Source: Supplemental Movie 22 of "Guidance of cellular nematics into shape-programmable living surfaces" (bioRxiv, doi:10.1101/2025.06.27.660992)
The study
The authors grow layers of NIH/3T3 mouse fibroblasts, elongated cells that line up with their neighbours (nematic order). Fibronectin micropatterns with thin non-adhesive lines, surrounded by a cell-repellent coating, set the direction of cell alignment and the positions of topological defects, points where the alignment is locally lost. They measure forces in these layers, model them, and release the layers from the substrate.

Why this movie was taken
It shows a circular layer patterned with four topological defects while collagenase digests the extracellular matrix holding it to the substrate. Other layers in the study were given Blebbistatin first to lower contractility and prevent fracture; this is not stated specifically for this movie. Single panel, phase contrast, no fluorescent marker. The printed clock runs from 0 to 26 min over 54 frames; in the related figure, time is counted from the start of collagenase treatment. Scale bar 100 µm.

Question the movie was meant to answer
What happens to the outline, position and form of a four-defect cell layer when its attachment to the substrate is removed, and when?

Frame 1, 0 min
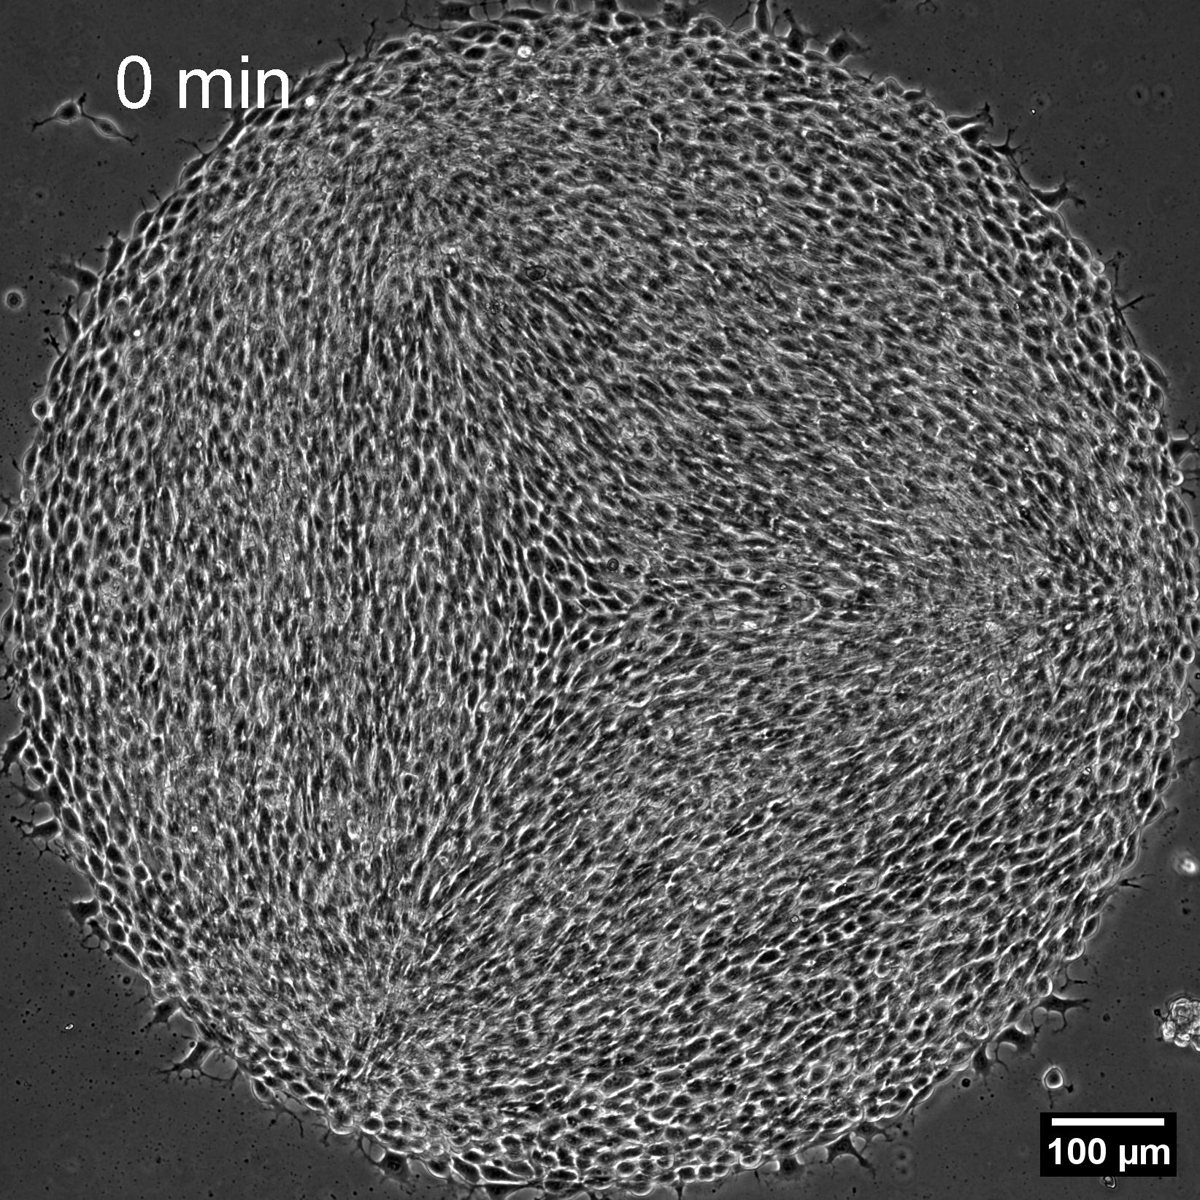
This is a confluent layer of NIH/3T3 fibroblasts, about 1 mm across, held as a disc by its fibronectin island. Fibroblasts pull on the matrix through actomyosin linked to integrin adhesions and on one another through cell-cell contacts. While the matrix is anchored, the substrate balances that tension, so the layer can be prestressed without changing shape. Because elongated cells pull mostly along their long axis, the alignment pattern should also set the pattern of stress.

That pattern is clear here. Three domains of parallel cells meet at the centre in a three-armed arrangement, a −1/2 defect, where the cells are broader and more polygonal. Near the rim, cells fan and bend around three further sites, which I read as +1/2 defects; together the four give a net charge of +1.

Collagenase will cut collagen in the matrix anchoring the layer, probably leaving the cells' contractile machinery largely intact. The test is whether the freed layer shrinks evenly or deforms according to its defects.

For now the layer is still anchored: its outline is nearly circular, its cells are spread, and rim cells extend spiky protrusions over the repellent surround. No detachment is visible, and Blebbistatin treatment cannot be judged from this image.

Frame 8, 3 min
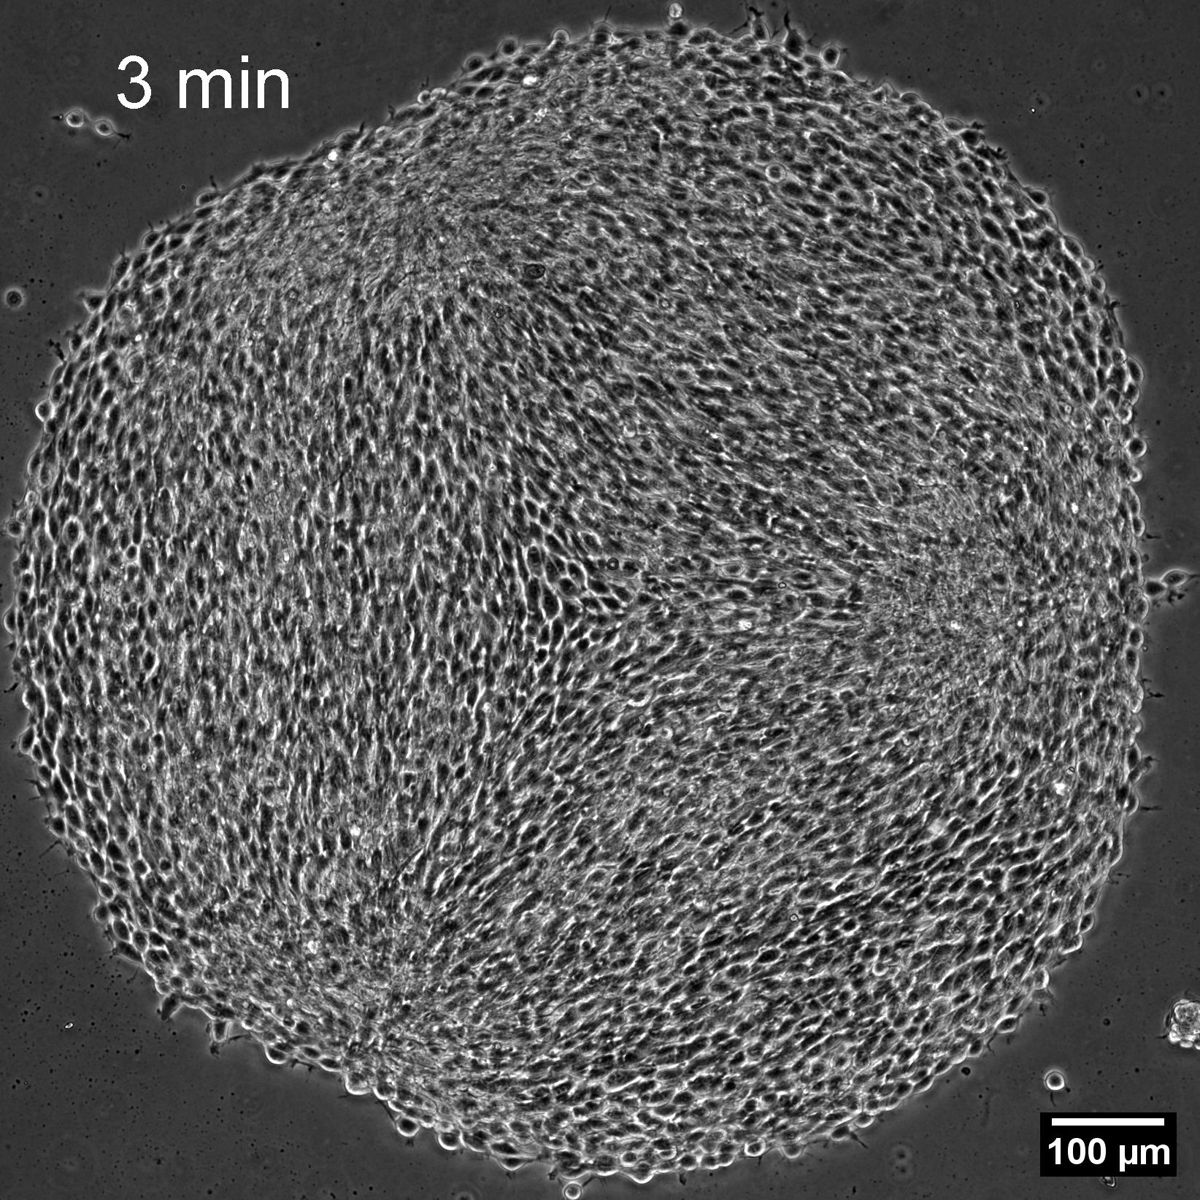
The layer is starting to come free, and it shrinks unevenly, following its defects. The rim hardly moves for the first minute or so, then draws in from about 2 min, most strongly beside the three +1/2 sites, by roughly 50 µm at the fastest. The arcs between them stay nearly in place, so the disc flattens into a rounded form with three blunted sides. Cells at the retracting sites look crowded and finely textured, while the central −1/2 defect stays put.

Rim cells lose their spikes and round up, and beside one +1/2 site a pair of cells trails outside the retreating edge, still joined to it. The isolated pair of cells outside the layer rounds up too, which fits a general loss of anchorage.

Two aligned domains converge at each +1/2 site, so their pull along the cells' long axes probably adds up to an inward force once the matrix weakens. Earlier or easier detachment there could contribute. The still centre may remain attached or simply be balanced by three similar pulls.

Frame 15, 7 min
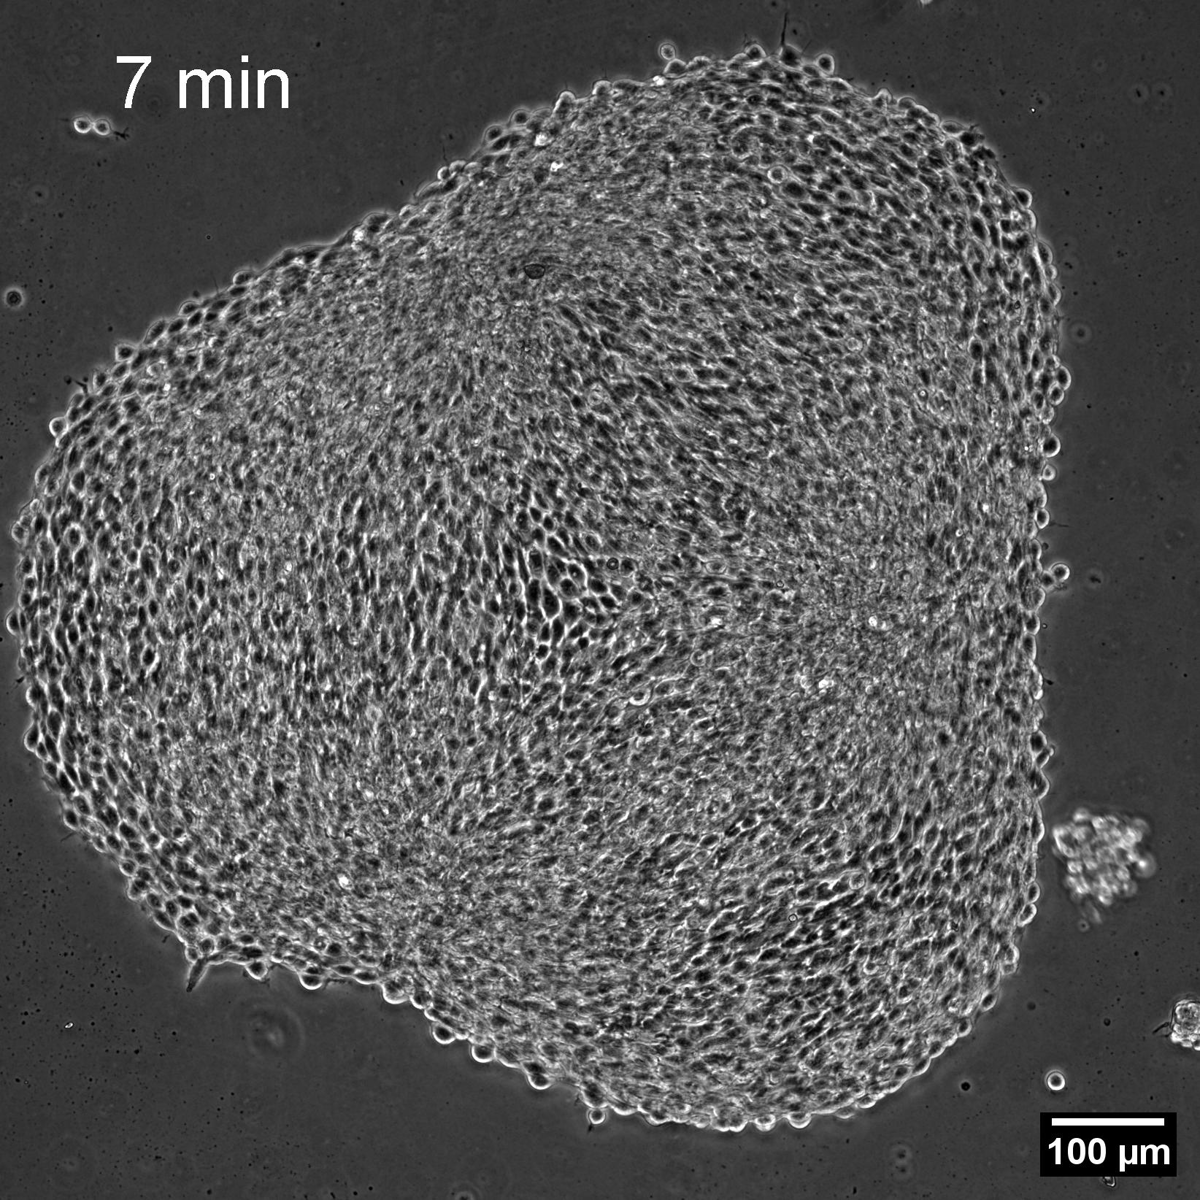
The layer's own tension is now reshaping it into a three-lobed form set by its defects. All three +1/2 regions move toward the middle, and the nearby rim travels about 75–100 µm at a fairly steady 20–30 µm/min. Two sides have become slightly concave and the third nearly flat, so this goes beyond even shrinkage. The aligned domains between them form the lobes: one tip barely moves, while the other two draw in by only about 10 and 20 µm.

Cells between each +1/2 site and the centre lose their clear outlines and look shortened and crowded, probably thickening the layer. The −1/2 core keeps its place and its polygonal cells, and with no sideways drift the pulls appear balanced. Steady retraction over minutes suggests that progressive release, drag or continuing contraction sets the pace.

The layer stays continuous; the clump beside it drifted in from outside. The pair of cells trailing at one +1/2 site is towed inward with the rim, so cell-cell links there hold. A stretched cell at one corner suggests some anchorage persists.

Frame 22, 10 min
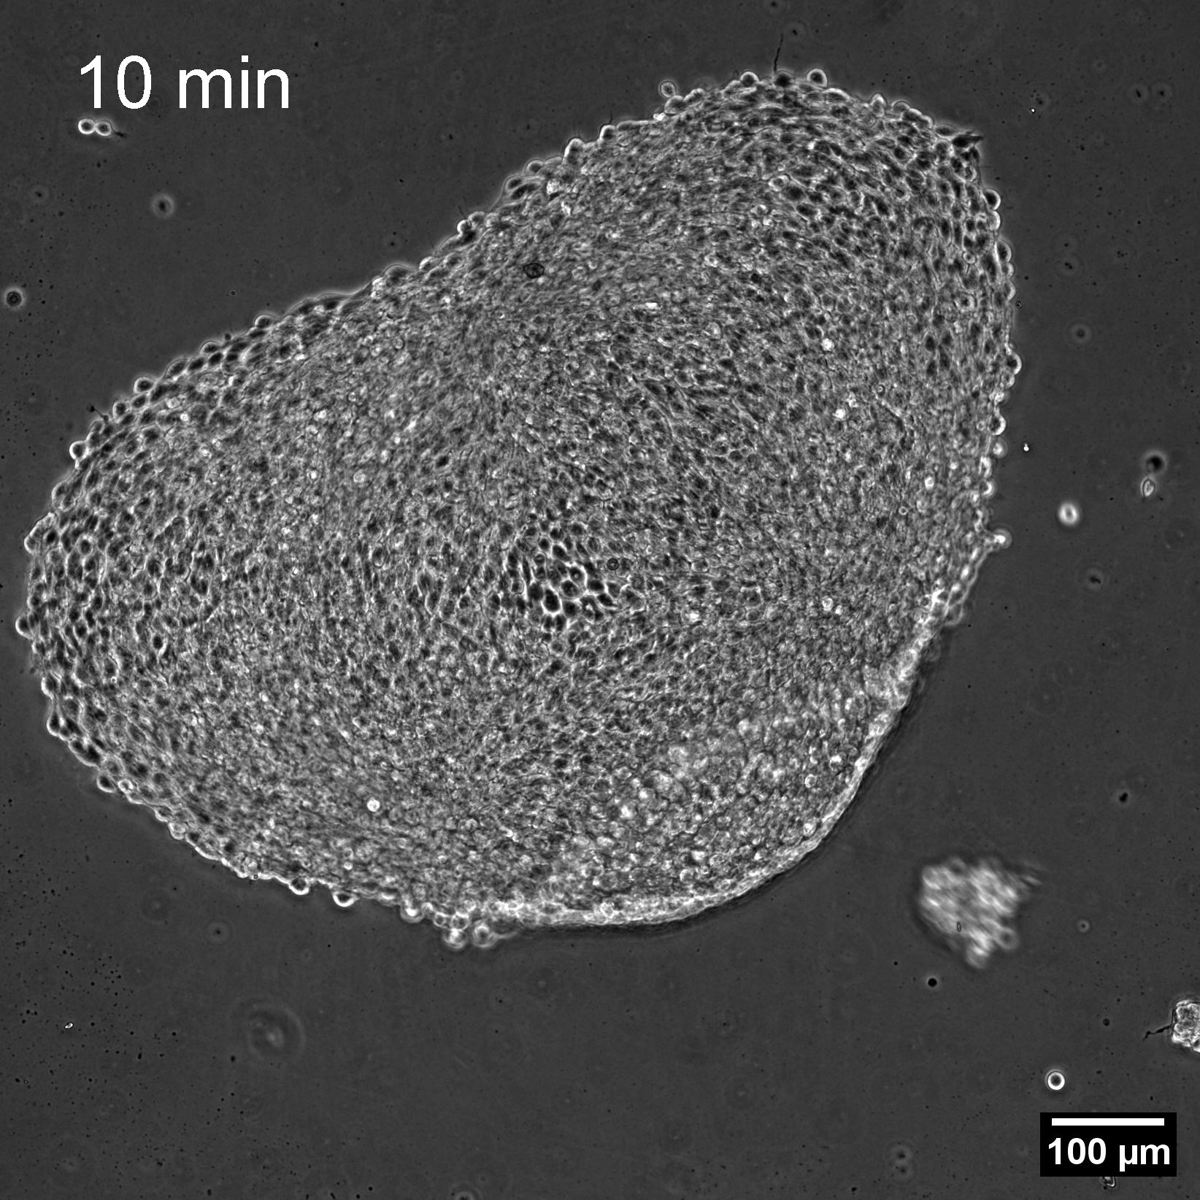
The layer now leaves the plane: one lobe, the one whose tip had already drawn in most, detaches and folds back on itself, breaking the three-fold symmetry. Around 8 min its rim lifts out of focus. By 9 min a smooth crease has replaced the beaded edge, and a band of rounded cells, probably the former rim, then advances inward as the flap widens to roughly 100 µm or more. The lobe's outline retreats by about 230–250 µm, roughly 70 µm/min, while cells further inside hardly move, so most of this loss is folding rather than contraction. Unequal tension through the layer's thickness could curl a freed sheet. The flap probably lies on top: in a two-defect layer of the same study, nuclei vanish from the substrate plane at the rim but stay in it at the centre, although phase contrast alone cannot settle this here.

The other two lobes stay flat and largely in place. A stretched cell still tethers one of them, while the anchored corner noted earlier has let go. The −1/2 core has not moved although the pulls are now lopsided, favouring residual anchorage over the simple balance I suggested. Its polygonal patch is shrinking as neighbours crowd in, and no tear is visible.

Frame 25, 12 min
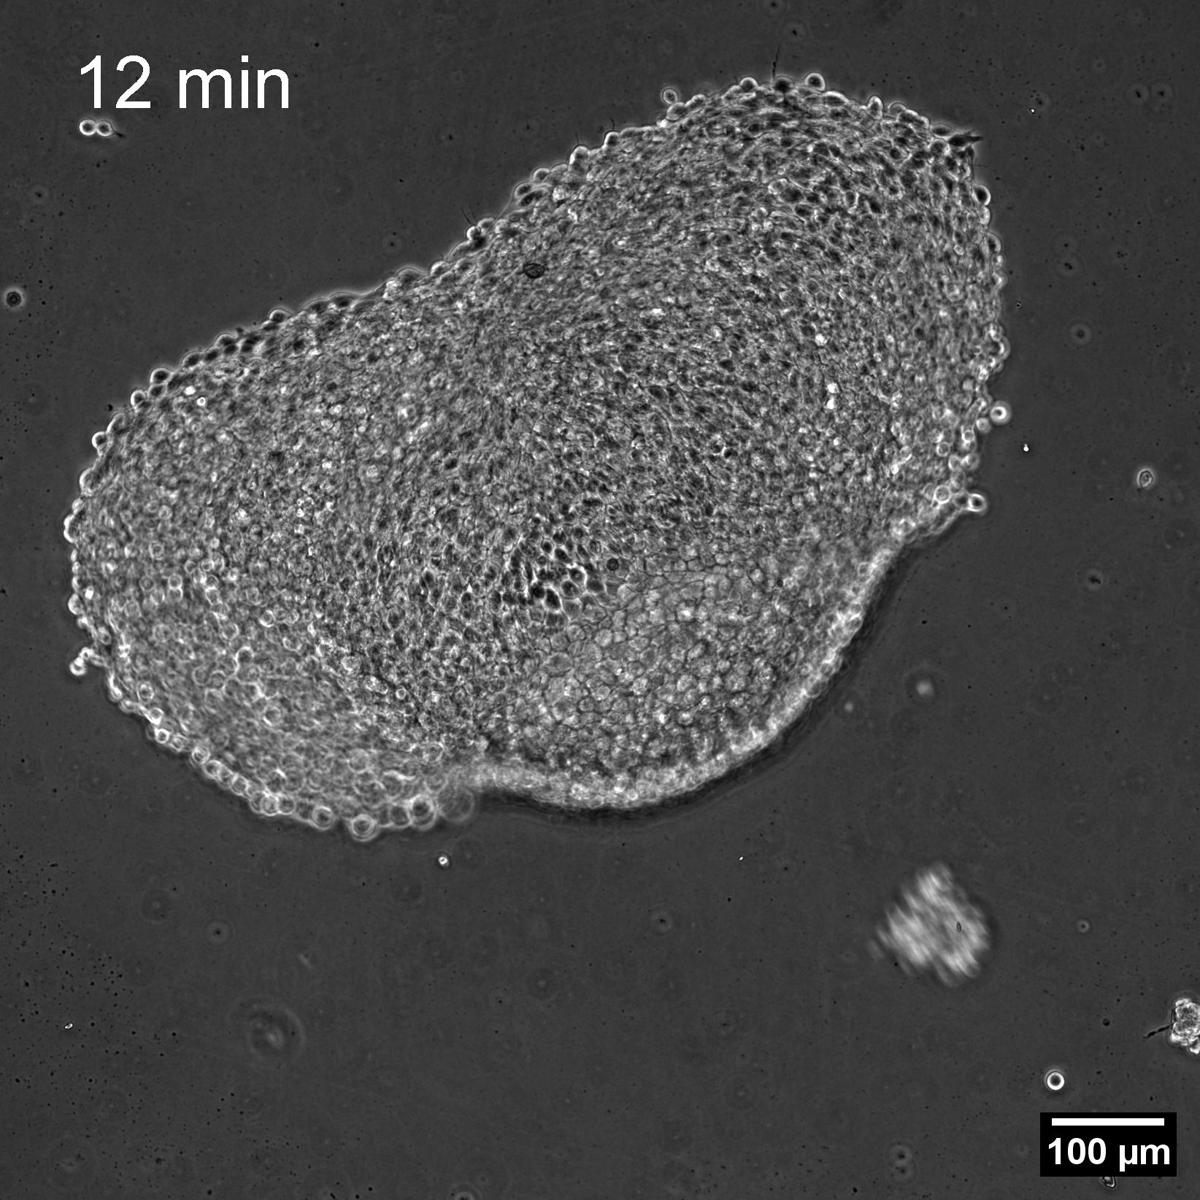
Detachment now spreads to a second lobe. Its tip barely shifts until after 11 min, then draws in by about 30 µm within one frame. Its lower rim moves 50–60 µm over the interval, while its dark, spread cells become rounder, paler and softer in focus, suggesting loss of adhesion and lifting.

Meanwhile the folded lobe's crease advances inward by about 100 µm in roughly 1.5 min. That keeps the roughly 70 µm/min it had while folding, well above the 20–30 µm/min seen where the flat rim retracted, probably because folding adds to contraction. A notch now separates the two lobes at one +1/2 site. Compact, cobblestone-like cells reach the border of the −1/2 core. The cells that can be followed there shift by only a few micrometres between frames as the border passes, so they are probably cells of the underlying sheet relaxing in place behind an advancing detachment front rather than the flap sliding in over them.

The core still does not move, supporting residual anchorage there. The third lobe remains tethered at its corner, though its nearby side retracts slightly. Release is therefore staggered between lobes, and the layer remains continuous.

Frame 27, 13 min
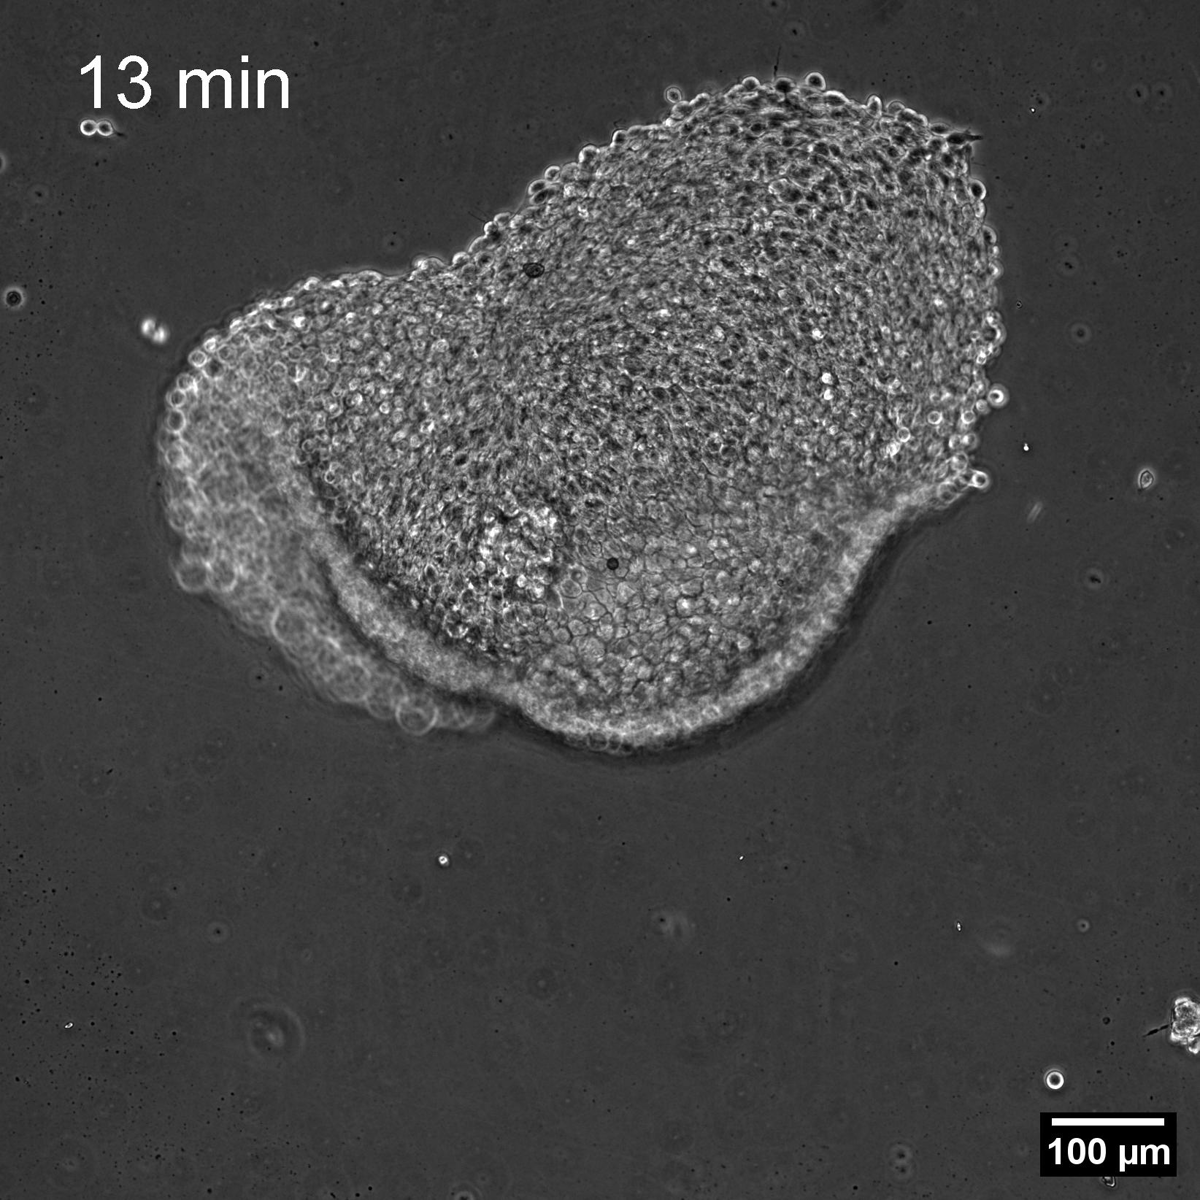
The anchorage at the centre now gives way, and the second lobe comes up out of the plane. The −1/2 core still has its dark, spread polygonal cells until about 12.5 min. By 13 min a cluster of bright, rounded cells lies roughly 40 µm away, toward the far side of the layer. This is probably the core itself, its cells rounding and recoiling as adhesions fail. The sudden shift supports local attachment, rather than balanced pulls, as what had held it still.

The second lobe's tip and lower rim each travel about 90 µm in a minute while its rim cells blur. A smooth crease, continuous with the first lobe's fold, runs inward along its base, so bending seems to spread from lobe to lobe. Whether this lobe will fold over, as the first appeared to, is not yet clear.

The first crease advances another 40–50 µm. The third lobe keeps its spread cells and barely moves at its tip, so it now probably anchors the whole layer, which remains continuous.

